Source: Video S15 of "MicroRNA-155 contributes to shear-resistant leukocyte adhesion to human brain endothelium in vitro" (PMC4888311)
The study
The authors change the level of microRNA-155 in a monolayer of human brain endothelial cells (hCMEC/D3), flow human leukocyte lines over it (Jurkat T cells or THP-1 monocytes), and film how the leukocytes interact with it.

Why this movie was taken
The caption says THP-1 cells over hCMEC/D3 transfected with a scrambled anti-miR (control) and treated with TNFα + IFNγ, 1 ng/ml, for 24 h. The order of files in the text suggests instead Jurkat cells over anti-miR-155-transfected, cytokine-treated endothelium, so cell type and transfection are uncertain. Green: leukocytes labelled with the dye CMFDA; the endothelium is unlabelled. Single fluorescence panel, 10x objective. Flow is 0.5 dyn/cm² for 5 min, then 1.5 dyn/cm² for 30 s. Stated rate 40 images per min, recording 5.5 min, field 640 × 480 µm; no clock or scale bar in the frames. The yellow arrowheads are added annotations, not cells.

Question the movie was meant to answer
How do the leukocytes behave on this endothelium under flow, and do any stay in place throughout, including when the flow is changed?

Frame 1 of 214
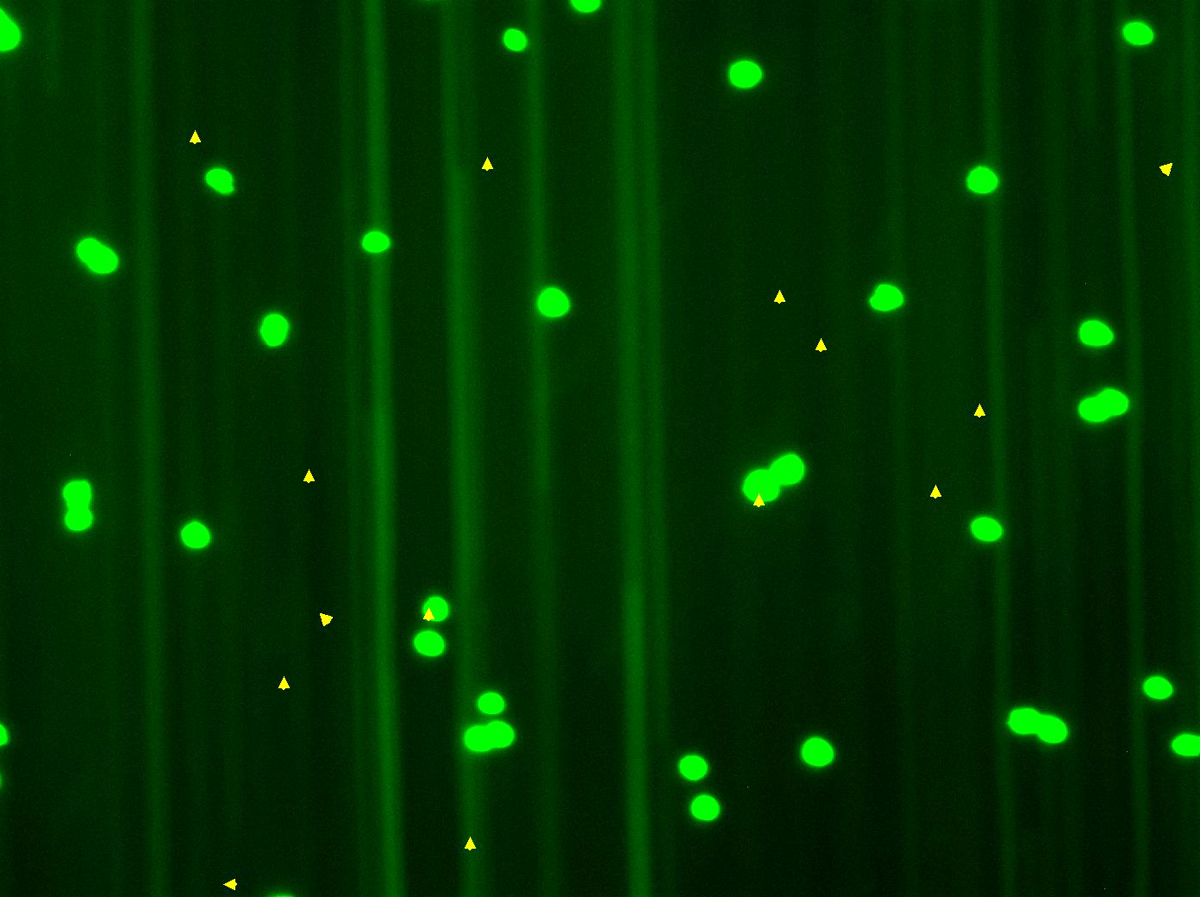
The system is a model of the inflamed blood–brain barrier: an unlabelled monolayer of human brain endothelial cells, with CMFDA-filled leukocytes (THP-1 or Jurkat; the records conflict) carried across it by flow. TNFα and IFNγ are known to make endothelium display adhesion molecules such as VCAM-1 and ICAM-1 along with chemokines. Leukocytes are slowed by brief bonds, and firm arrest follows when activated integrins such as VLA-4 and LFA-1 hold; on other human brain endothelium, both integrin families had to be blocked to prevent T-cell arrest under flow (PMC10204262). Sustained endothelial miR-155 has been linked to more adhesion molecules in vascular inflammation (PMC13222186), so altering it could change how many cells are caught. The planned rise in shear tests whether their bonds hold.

This image shows two populations of leukocytes. Some stream past without being captured, smearing into long streaks that reveal the flow axis. About thirty other bodies, single cells or pairs and small clusters, are compact, so they moved little during the exposure and are probably held at the endothelial surface. They are round to slightly oval, with no obvious spreading. CMFDA fills the cytoplasm and reports position, not activation.

One frame cannot separate firm arrest from slow rolling. It may also be a stray image from another moment: companion recordings open on an almost empty, dark field, one of them after a single unrelated blurred image. Most arrowheads mark endothelium with no leukocyte on it.

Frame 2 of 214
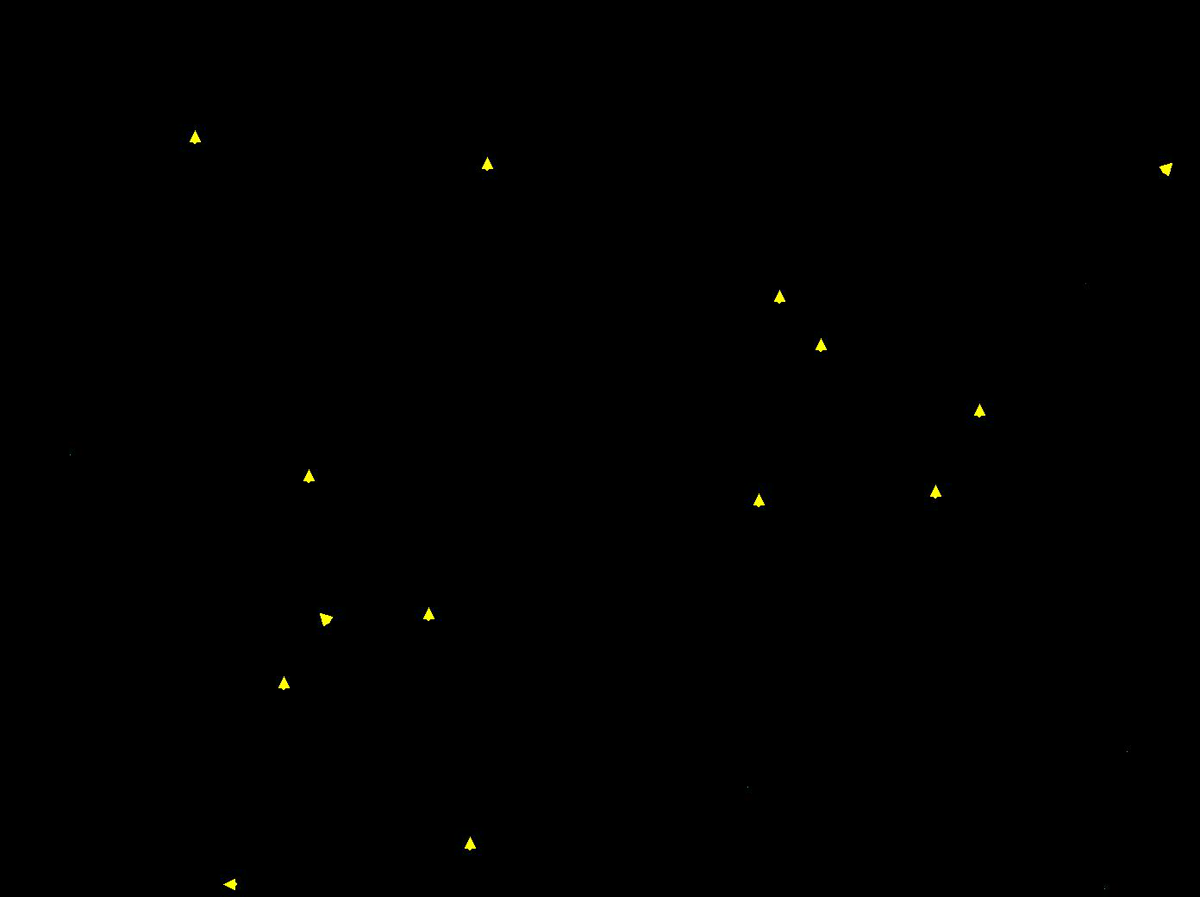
The endothelium most likely carries no labelled leukocytes yet, and this dark field is probably the true start of the run. Within one frame, about 1.5 s at the stated rate, every compact body, every streak and the diffuse background of the opening image vanish together, and only the added arrowheads remain.

No cellular process fits that as a loss. Detachment would release cells one by one or in groups and leave labelled cells still streaming past. CMFDA products are trapped inside living cells by reaction with thiols, so neither leakage nor ordinary bleaching should erase every cell this quickly.

The simpler reading is that the opening image belongs to another moment and that the leukocytes have not yet been drawn into this part of the channel. Companion recordings of the same assay also begin with a dark or nearly empty field, one of them straight after an unrelated first image. A lamp that was off for this frame would look the same, so darkness alone cannot prove the absence of cells. Either way, this blank should not be counted as detachment.

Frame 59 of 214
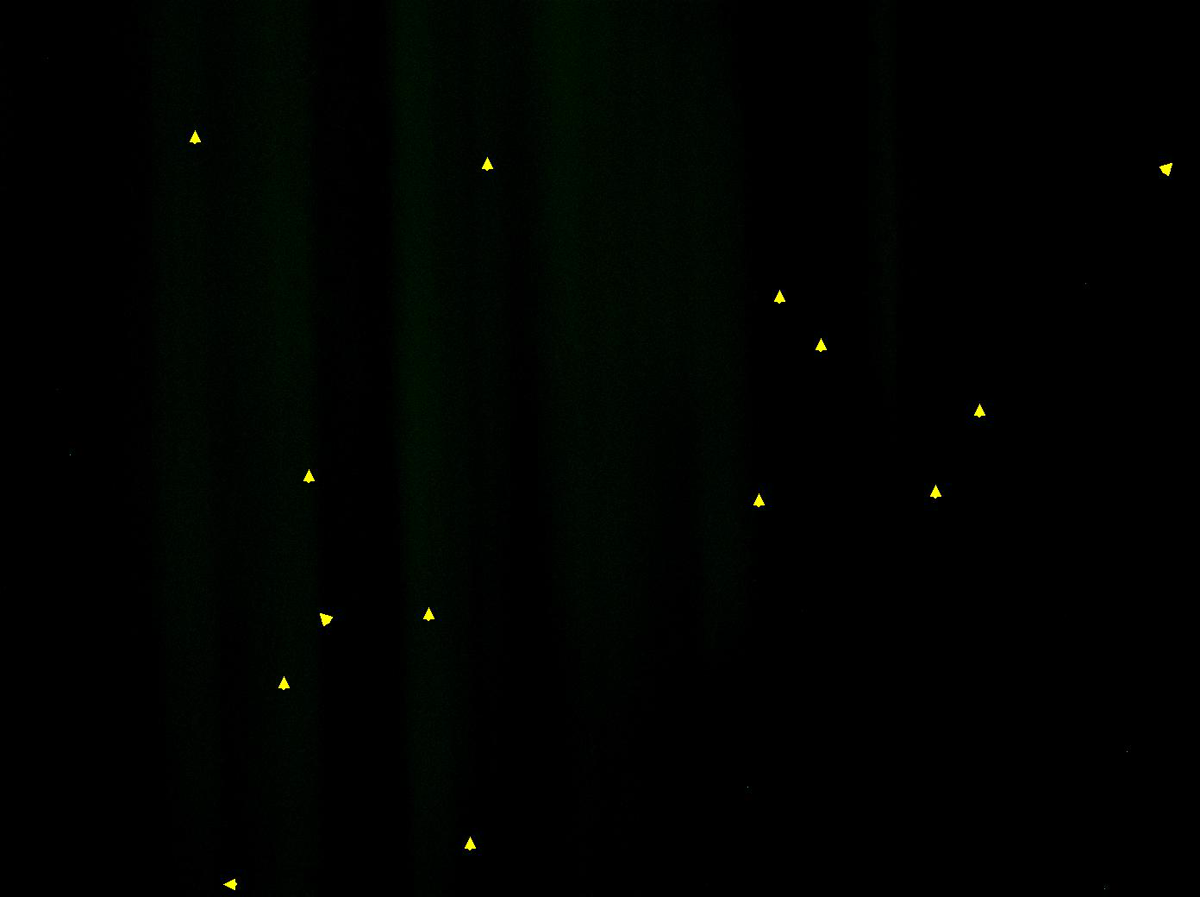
The first labelled leukocytes are now reaching this endothelium, still carried in the stream and not captured. Over about 85 s at the stated rate the field stays almost empty, but a few lone cells cross at roughly 33, 36 and 53 s. They leave narrow streaks, some ending within the field, each gone by the next frame. Those streaks show that fluorescence is being recorded and that no leukocyte is held, so the dark interval is mostly a wait for the cells to arrive.

In the last few frames faint CMFDA signal appears as broad bands along the same axis. The bands are wider than a leukocyte and some fade partway across, as expected if the front of the cell suspension sweeps past out of focus, above the monolayer. Cells at that height cannot form adhesion-molecule bonds, whatever the endothelium displays; camera smear remains a weaker explanation for the bands.

No compact bodies are visible and the marked sites remain empty. Held cells would outshine these smears, so none of the opening image's thirty bodies is on this endothelium now.

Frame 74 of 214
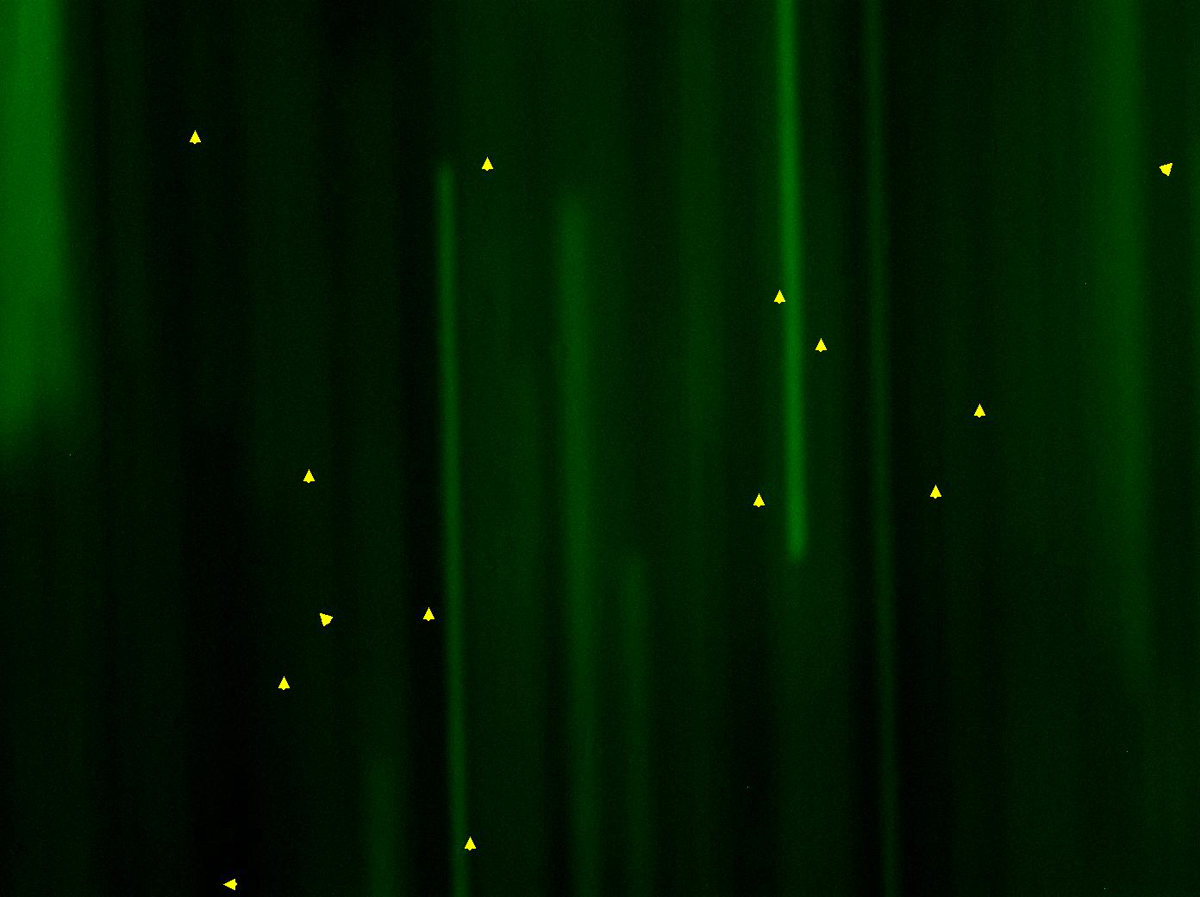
More leukocytes are now reaching the endothelium, and some travel closer to its surface, but none has been caught. Over about 22 s at the stated rate, the faint wide bands give way to brighter streaks, a few as narrow as a cell. That is expected when cells pass nearer the focal plane, probably because denser leukocytes sink as the stream carries them.

Several streaks end abruptly within the field, marking how far a cell moved in one exposure. With at least 300 µm covered in no more than 1.5 s, these cells exceed roughly 200 µm/s, plausible for free flow near the wall at 0.5 dyn/cm² and well above usual rolling speeds. No bright body sits at the streak ends, so these are not arrests, and the marked sites remain empty.

The finite, changing streaks make the camera smear I considered earlier unlikely. TNFα and IFNγ may already have made the endothelium adhesive, but no sustained bond is visible yet.

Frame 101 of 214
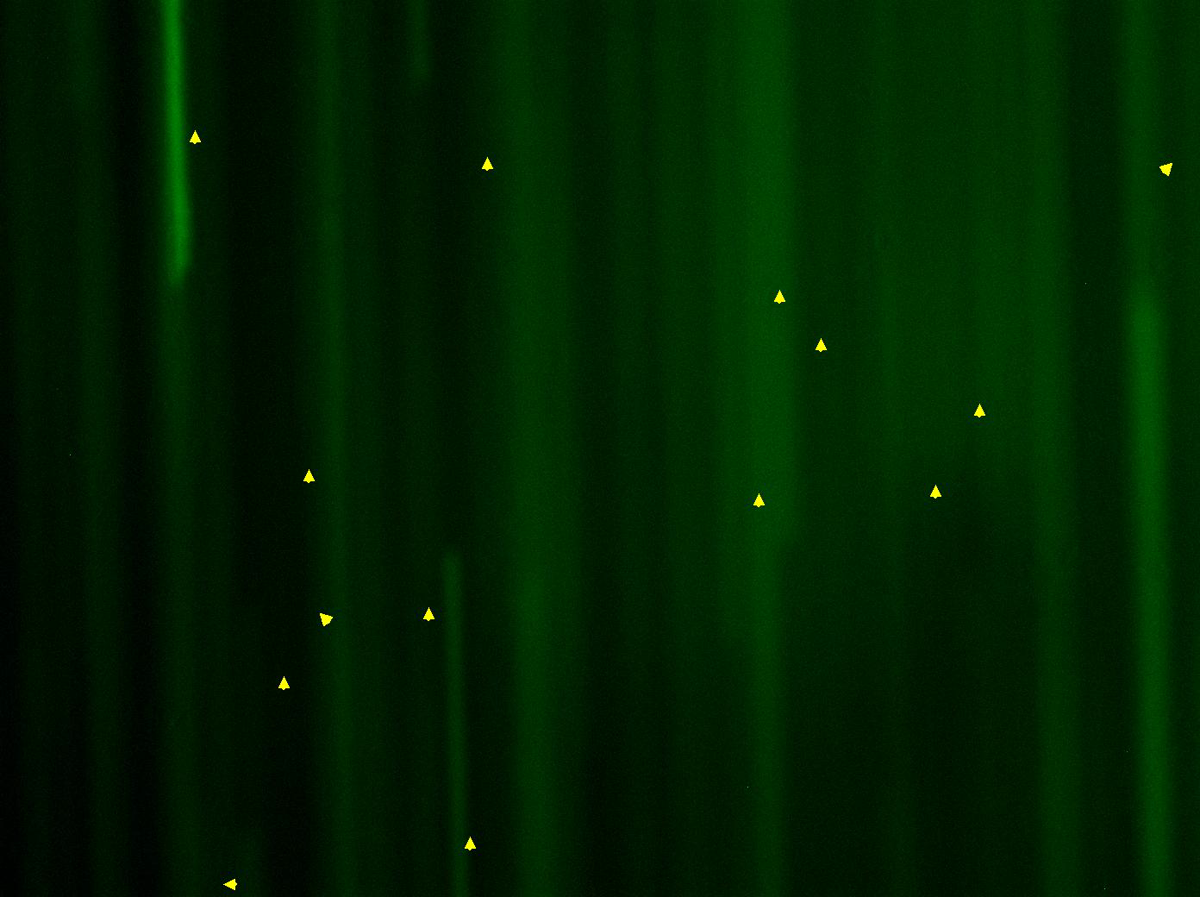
Leukocytes keep streaming over the endothelium in uneven numbers, and still none is caught. Over these 40 s or so at the stated rate, narrow, bright CMFDA streaks come and go in different lanes, and at one point almost no sharp streak is present. That corrects my suggestion of a progressive approach to the surface: cells near the focal plane pass intermittently, and steady sinking is not evident.

One narrow streak now runs beside a marked site, yet no compact body stays there or at any other. A cell moving above 200 µm/s would cross a 30 µm stretch of endothelium in about 0.15 s, leaving little time for VLA-4 to engage VCAM-1. Probably few leukocytes have yet come close enough to touch the monolayer, so this does not show that it is non-adhesive.

With no held cells about 2.5 min in, the first frame's thirty bodies look even more likely to be out of sequence.

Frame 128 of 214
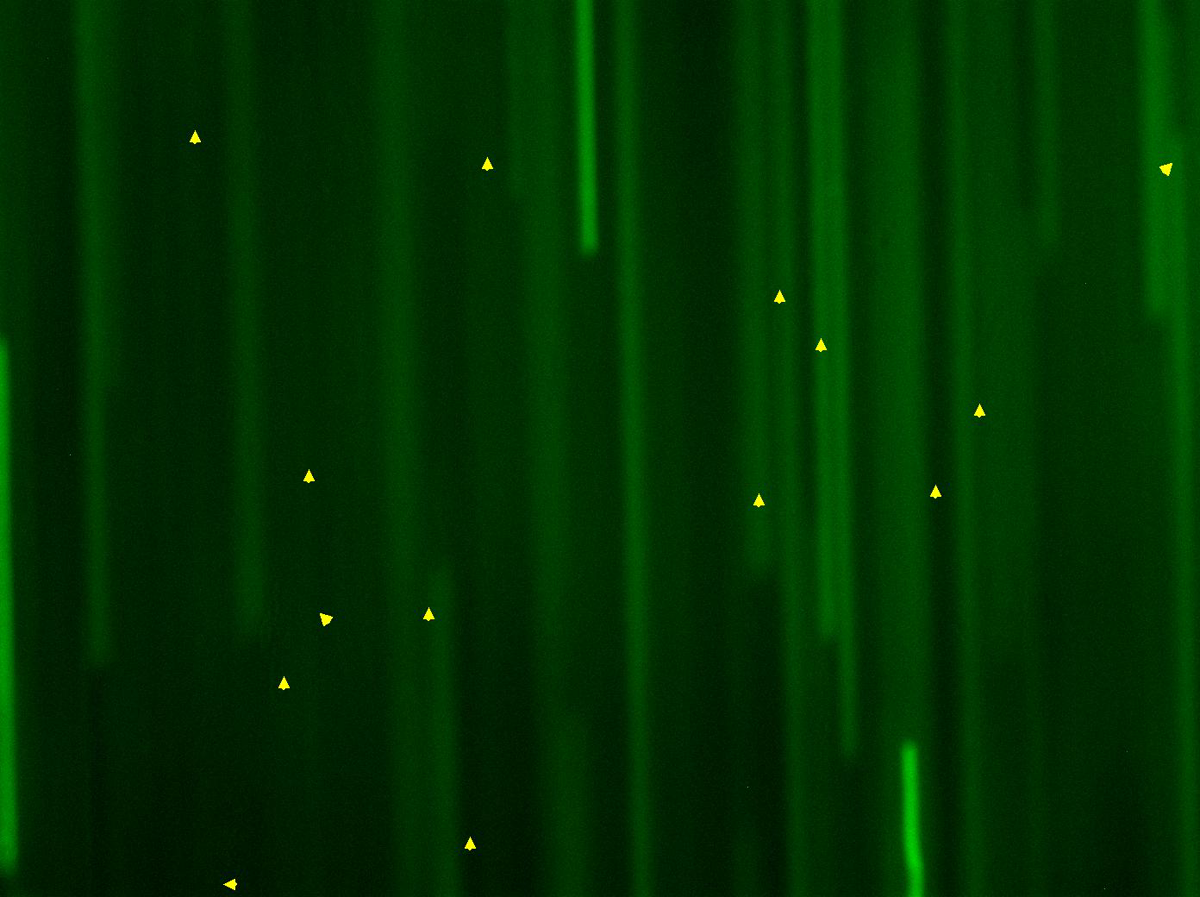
Some leukocytes are now moving slowly enough to suggest contact with the endothelium, though none has been caught. Over about 40 s at the stated rate, brighter, cell-wide streaks appear among the diffuse bands. In one exposure a bright streak spans about 165 µm while a dimmer neighbour covers about 420 µm, so the brighter cell moved roughly 2.5 times slower and left more CMFDA light along each stretch.

Soon after, another streak spans only about 65 µm, with bright knots at both ends. That could be one cell that paused, slipped and paused again, probably through short-lived bonds such as VLA-4 with VCAM-1; two cells in the same lane could look similar. It was gone within about 6 s, so any bond was brief. Hydrodynamic slowing near the wall could also explain the slower streaks.

The marked sites still hold no compact bodies, including one that a slower cell passed closely, so firm arrest has not begun about 3.2 min in.

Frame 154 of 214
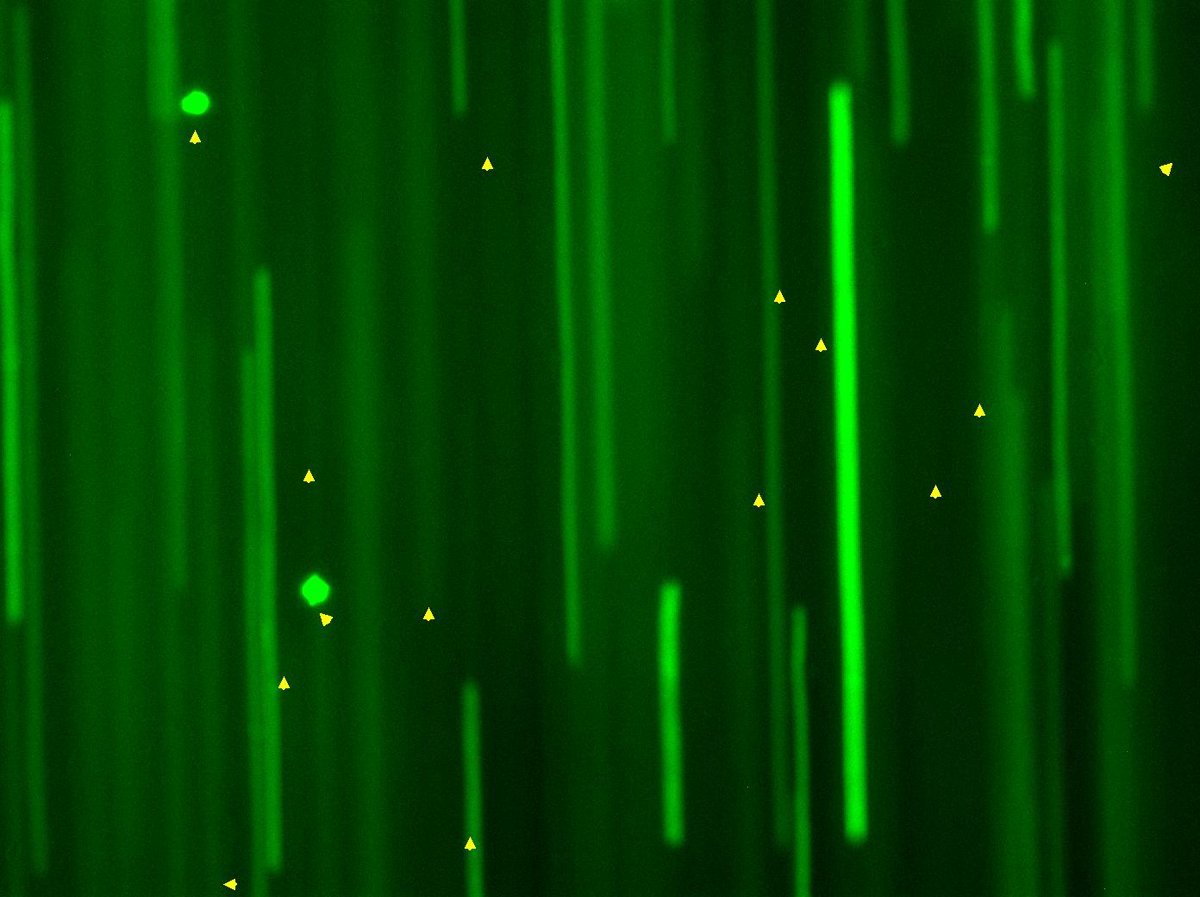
The endothelium has now caught its first leukocyte and stopped a second. The first leaves a smear of only about 35 µm within about 5 s of the previous frame, then sits as a compact, CMFDA-filled cell beside a marked site for at least 33 s at the stated rate, while others stream past. Activated integrins probably hold it, VLA-4 on VCAM-1 or LFA-1 on ICAM-1. It remains round, with no clear spreading or crawling.

Late in the interval a second cell appears upstream with a short smear, so it was barely moving. In the very next image, about 1.5 s later, a compact cell lies roughly 150 µm farther along the same lane, beside another marked site, and it holds that place for the remaining 4–5 s. If these are one cell, it averaged about 100 µm/s, too fast for steady slow rolling. It probably tethered, broke free, travelled near stream speed and was caught again; a different cell cannot be excluded.

More bright, cell-wide streaks suggest more leukocytes are travelling near the surface. Two marked sites gaining cells supports my guess that arrowheads anticipate later captures.

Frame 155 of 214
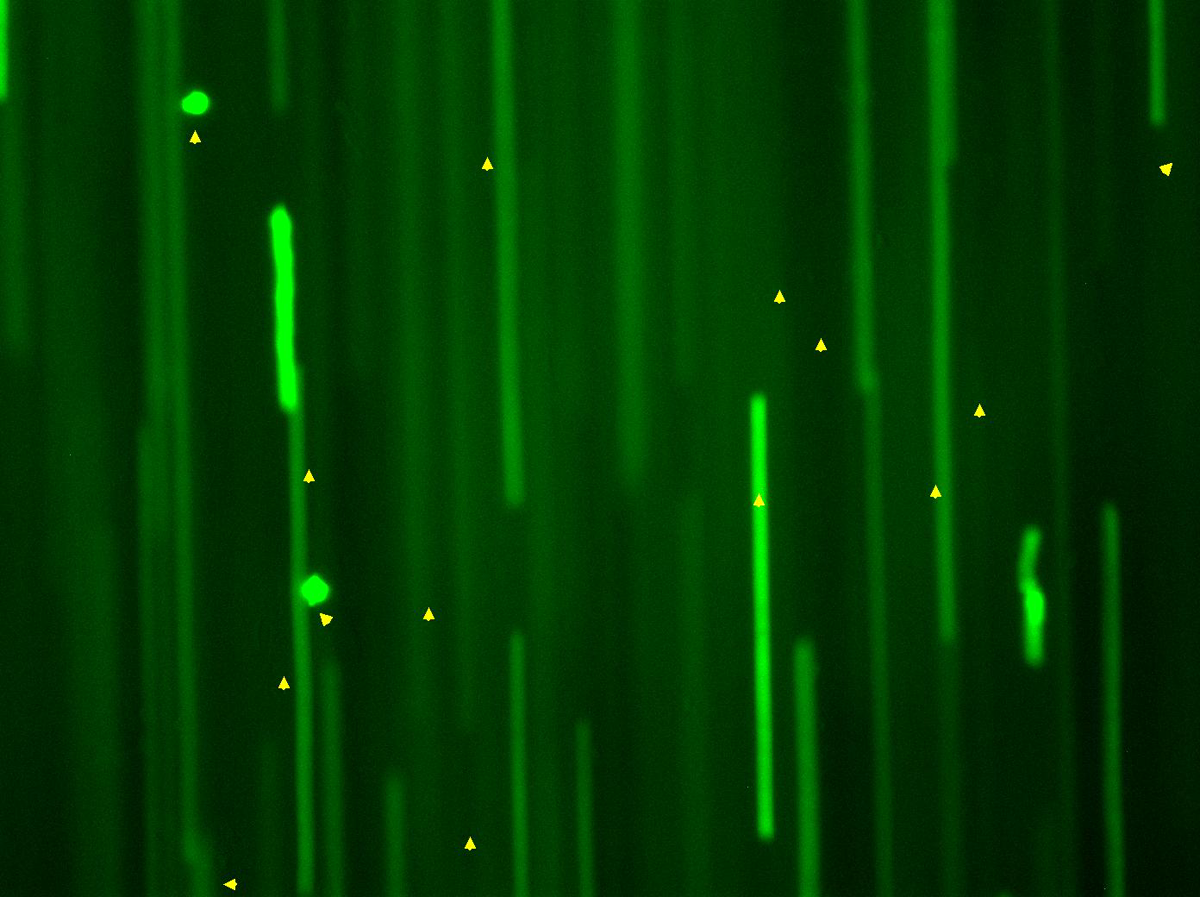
Both captured leukocytes hold their places while two more cells slow down near the endothelium. At the stated rate this interval is only about 1.5 s, but the second cell has now kept its position for about 6 s in all, shifting by less than 1 µm. That supports a real stop, though it is still too short to prove firm arrest. Both cells stay round, so any integrin bonds holding them have not produced visible spreading.

Among the moving cells, one leaves a crooked smear only about 70 µm long, with a bright knot partway, while nearby cells leave streaks several times longer in the same exposure. It probably paused and sidestepped as short-lived bonds formed and broke, perhaps VLA-4 with VCAM-1. Drag from the wall alone would be expected to slow it more smoothly, although collision with uneven endothelium is possible. A second cell covers about 105 µm more evenly, so bonds are less certain there. A faster cell crosses a marked site without stopping: contact, if made, does not guarantee capture.

